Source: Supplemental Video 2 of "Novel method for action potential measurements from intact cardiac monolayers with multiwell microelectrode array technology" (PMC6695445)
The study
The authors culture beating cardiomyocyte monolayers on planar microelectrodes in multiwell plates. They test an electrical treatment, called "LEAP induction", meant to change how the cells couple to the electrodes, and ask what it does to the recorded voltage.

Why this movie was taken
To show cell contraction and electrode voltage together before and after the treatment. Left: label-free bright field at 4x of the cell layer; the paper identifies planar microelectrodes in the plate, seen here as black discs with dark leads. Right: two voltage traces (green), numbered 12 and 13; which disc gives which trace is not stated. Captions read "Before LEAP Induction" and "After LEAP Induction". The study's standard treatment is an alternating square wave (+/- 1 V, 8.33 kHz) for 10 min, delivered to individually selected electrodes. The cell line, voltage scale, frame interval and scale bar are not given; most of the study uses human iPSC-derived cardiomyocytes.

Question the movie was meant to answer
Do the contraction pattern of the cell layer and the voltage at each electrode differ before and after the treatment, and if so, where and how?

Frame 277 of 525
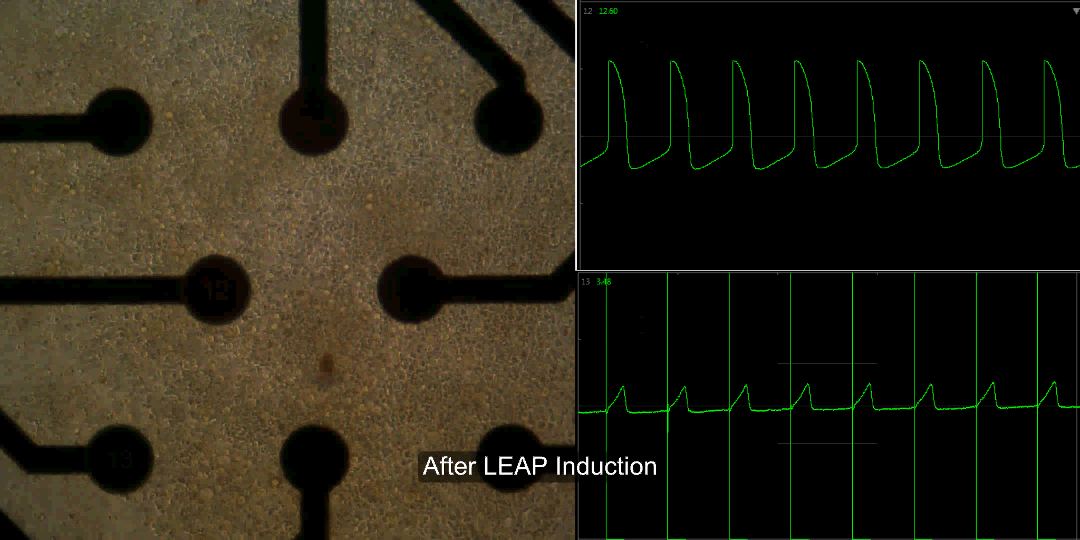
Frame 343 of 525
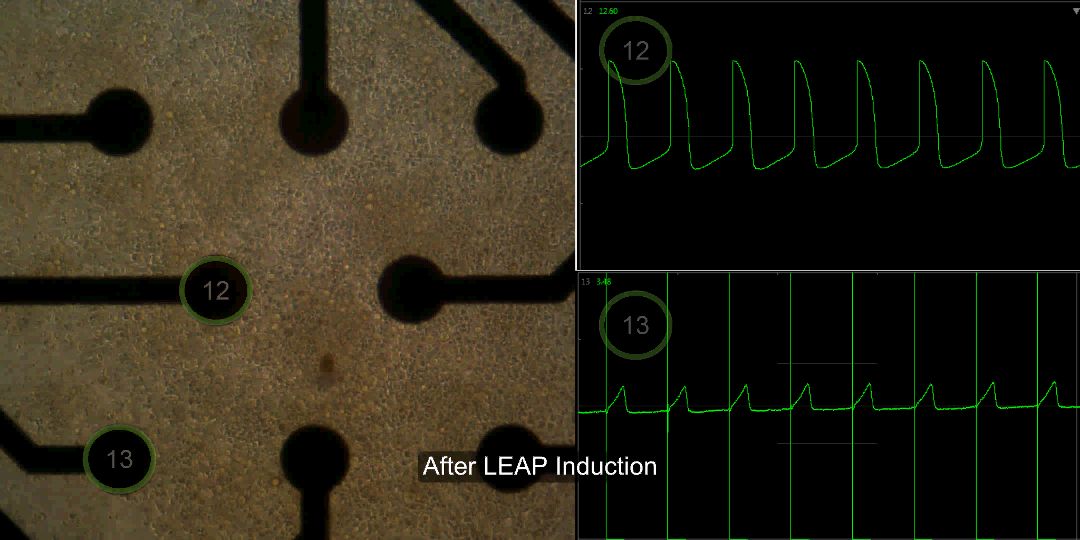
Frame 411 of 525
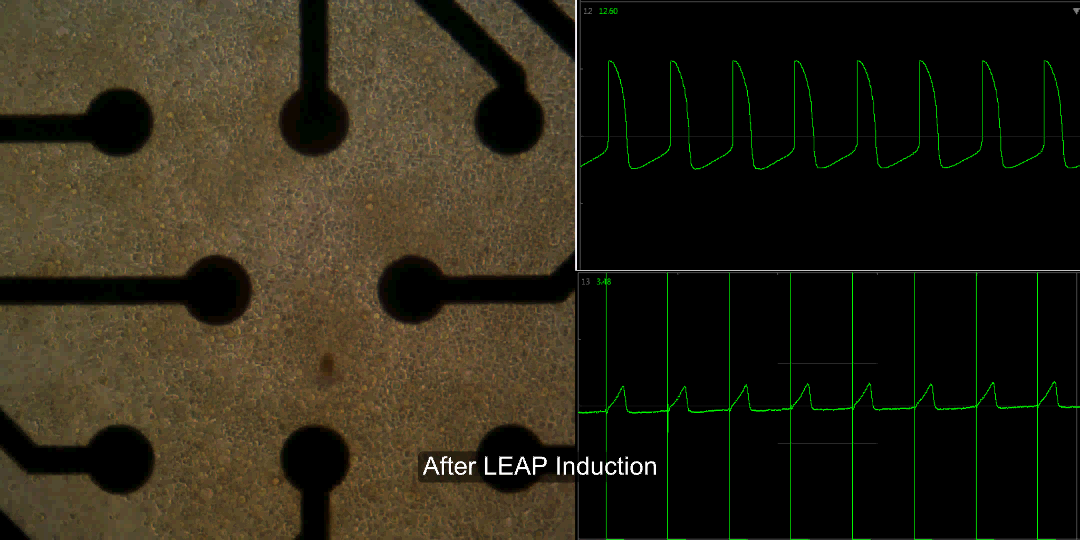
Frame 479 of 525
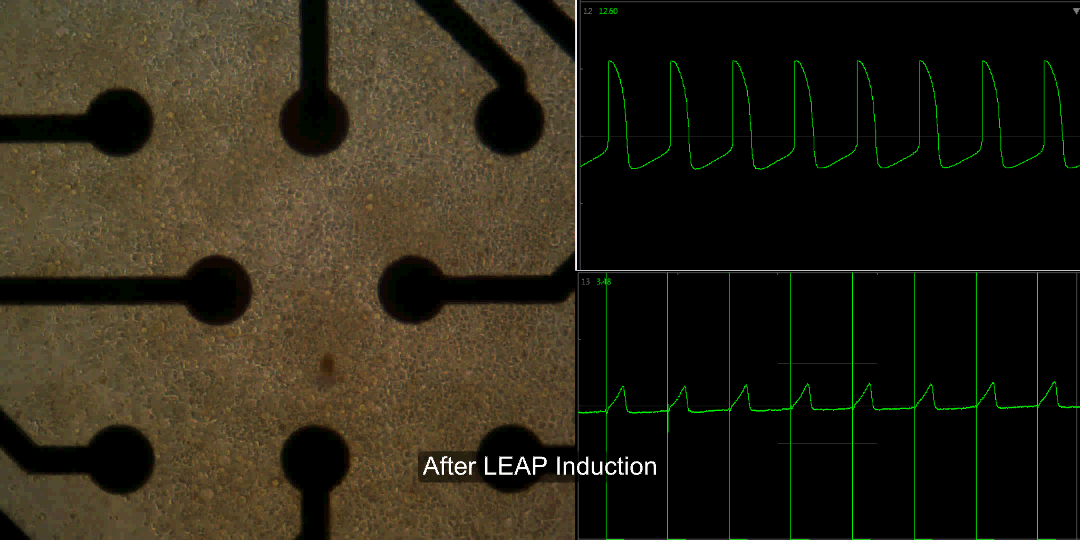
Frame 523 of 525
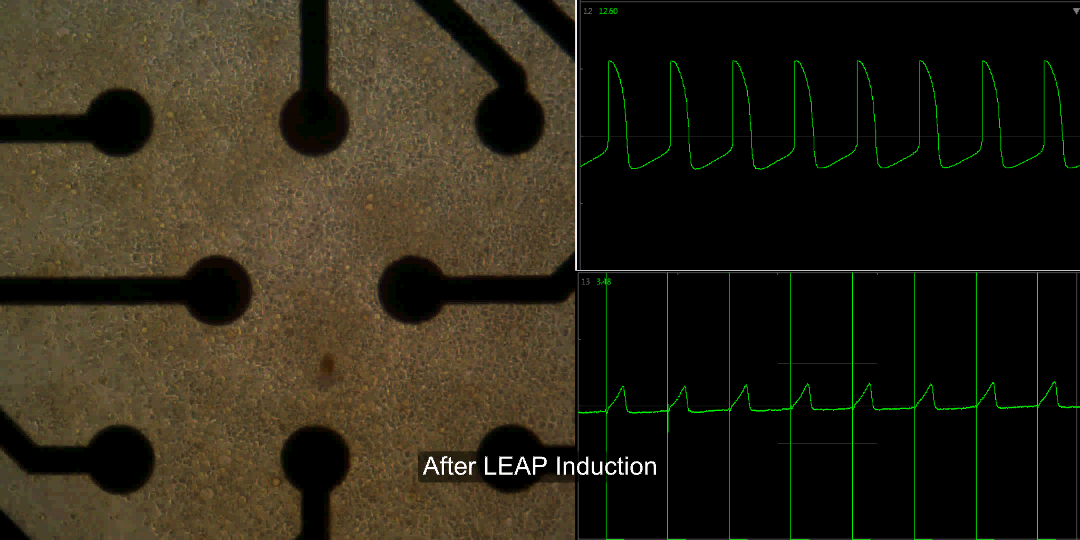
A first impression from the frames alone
After LEAP, cells beside the converted electrode gain a late swing toward it in each beat. Frames, as tracked in the notes: all six complete treated beats show cells moving off electrode 12 and then back toward it by up to about 1% of its diameter, against about 0.2% before. Cells near 13 change little. Knowledge: LEAP is presented as a change in cell-electrode electrical coupling, so a matching mechanical change is not expected from the background. Inference: cells over the electrode may stay shortened longer because calcium leaks in, or their adhesion may have changed so that they recoil differently. Refocusing and a shifted field separate the two films, and movement also grew beside one untraced electrode, so the link to treatment is not secure.

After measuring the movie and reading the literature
Treated electrode becomes a late contraction centre
In one well, after an electrical treatment, the heart-cell sheet around the one electrode whose signal changed was first pulled outward and then drawn inward from all sides in six of six beats, a late pull not seen there before or at five neighbouring electrodes.

What cannot be tested comes first. The films show one well and one electrode whose signal converted, with no sham treatment and no fixed focus, so neither cause nor mechanism is shown.

What is seen is clear. Before treatment, cells beside electrode 12 drift across it in one direction early in each beat, and radial motion averaged round the disc is near zero. After treatment the ring opens early (+0.2 to +0.37 px) and then closes on the electrode from every side (-0.44 to -0.67 px) in 6 of 6 beats. Measured from the pre-beat resting position, the inward swing is still present in 6 of 6 beats after, in 0 of 4 before, and at 0 of 5 neighbouring electrodes. The field is a sink centred on 12, gone about 130-145 px from its centre.

The effect is about 1% of the disc diameter. The After film is sharper, but blurring it leaves most of the swing, and the method would have seen it in the Before film. Patch matching agrees. The first reader was right about the swing, its size and its repetition, but it is not limited to the side away from 13. Repeated frames and a beat-period mismatch with the voltage display rule out comparing timing between films.

A passive overdamped sheet should return to rest, not pass it. I infer that the patch over the electrode yields early and shortens last. The action potential at 12 ends about when repolarisation ends at 13, so a longer electrical event is not an obvious cause. The authors say LEAP changes cell-electrode attachment and that the change is visible in both videos; none of the eight figures plots motion. Cardiomyocyte sheets on rigid plastic show multiphasic motion despite identical action potentials, linked to adhesion. Changed local attachment is my best reading, at about 45%; calcium loading and an unrelated regional change remain open.

Results against it: at the spontaneously converted electrode in Video 1 the sheet moves outward by 2.7 px and comes back with no comparable inward swing in 4 of 4 beats. Neighbours of 12 also moved somewhat more after treatment. If the two neighbours with brown rims were treated too, they did not follow.

The finding is real, partly announced by the authors, and a local case of known multiphasic contraction. A claim about LEAP in general would need more electrodes.

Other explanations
1. Prolonged or delayed contraction of cells over the electrode, e.g. from calcium entry (about 25%). For: early stretch then late shortening. Against: no calcium data; electrical repolarisation at 12 is about as long as at 13; the authors distinguish stable LEAP from electroporation, which decays within minutes, though that does not exclude a lasting leak.
2. Regional change of contraction between films, unrelated to treatment (about 20%). For: one well, no sham, field shifted 37 px, elapsed time unknown; multiphasic patches are normal on rigid plates; neighbours also moved somewhat more. Against: the sink is centred on the converted electrode and five neighbours keep their pattern.
3. Focus, compression or playback artefact (about 5%). Against: survives blurring, injection, patch-matching and pre-beat-reference tests. Playback does spoil timing: about 60 of 174 frames are unique, and the beat period falls from about 52 to 36 frames while the on-screen voltage period changes by about 3% of panel width, if both panels span equal time.
4. Passive, damaged patch (about 5%). Fits the outward-only motion in Video 1 but not the late inward overshoot here.

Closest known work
Nearest opened: PMC6695445 (source): same movie, states a visible coupling/attachment change. Left as new: the measured outward-then-inward motion, its confinement to 12, and that the spontaneous and induced examples, called functionally equivalent, move differently.
Nearest independent, opened by passages: PMC9299844, multiphasic contraction in hiPSC-cardiomyocyte sheets on rigid surfaces despite identical action potentials, lost on detachment and back on reattachment. Same kind of motion; no electrode or local electrical treatment.
PMC8433144 (opened by passages): nanovolcano electroporation, calcium influx discussed for membrane resealing; no mechanical change in the passages found.
PMC9612150, PMC3426852, PMC12075571: search openings only, not opened; no local contraction result visible there.

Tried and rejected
Sharpness difference as the cause: rejected by blurring. Reference choice creating the overshoot: rejected with pre-beat references. Chance pattern in the film: rejected by random centres and neighbours. Restriction to the side away from 13: rejected. Repeat of the late swing in Video 1: tested, not found. Brown rims on TM, 12 and weakly R after treatment as a sign of which discs were treated: undecidable, illumination and focus changed; if TM or R were treated, they show no inward swing, which would count against a general effect. One patch-matching attempt failed and a rerun gave no output; replaced by a check.

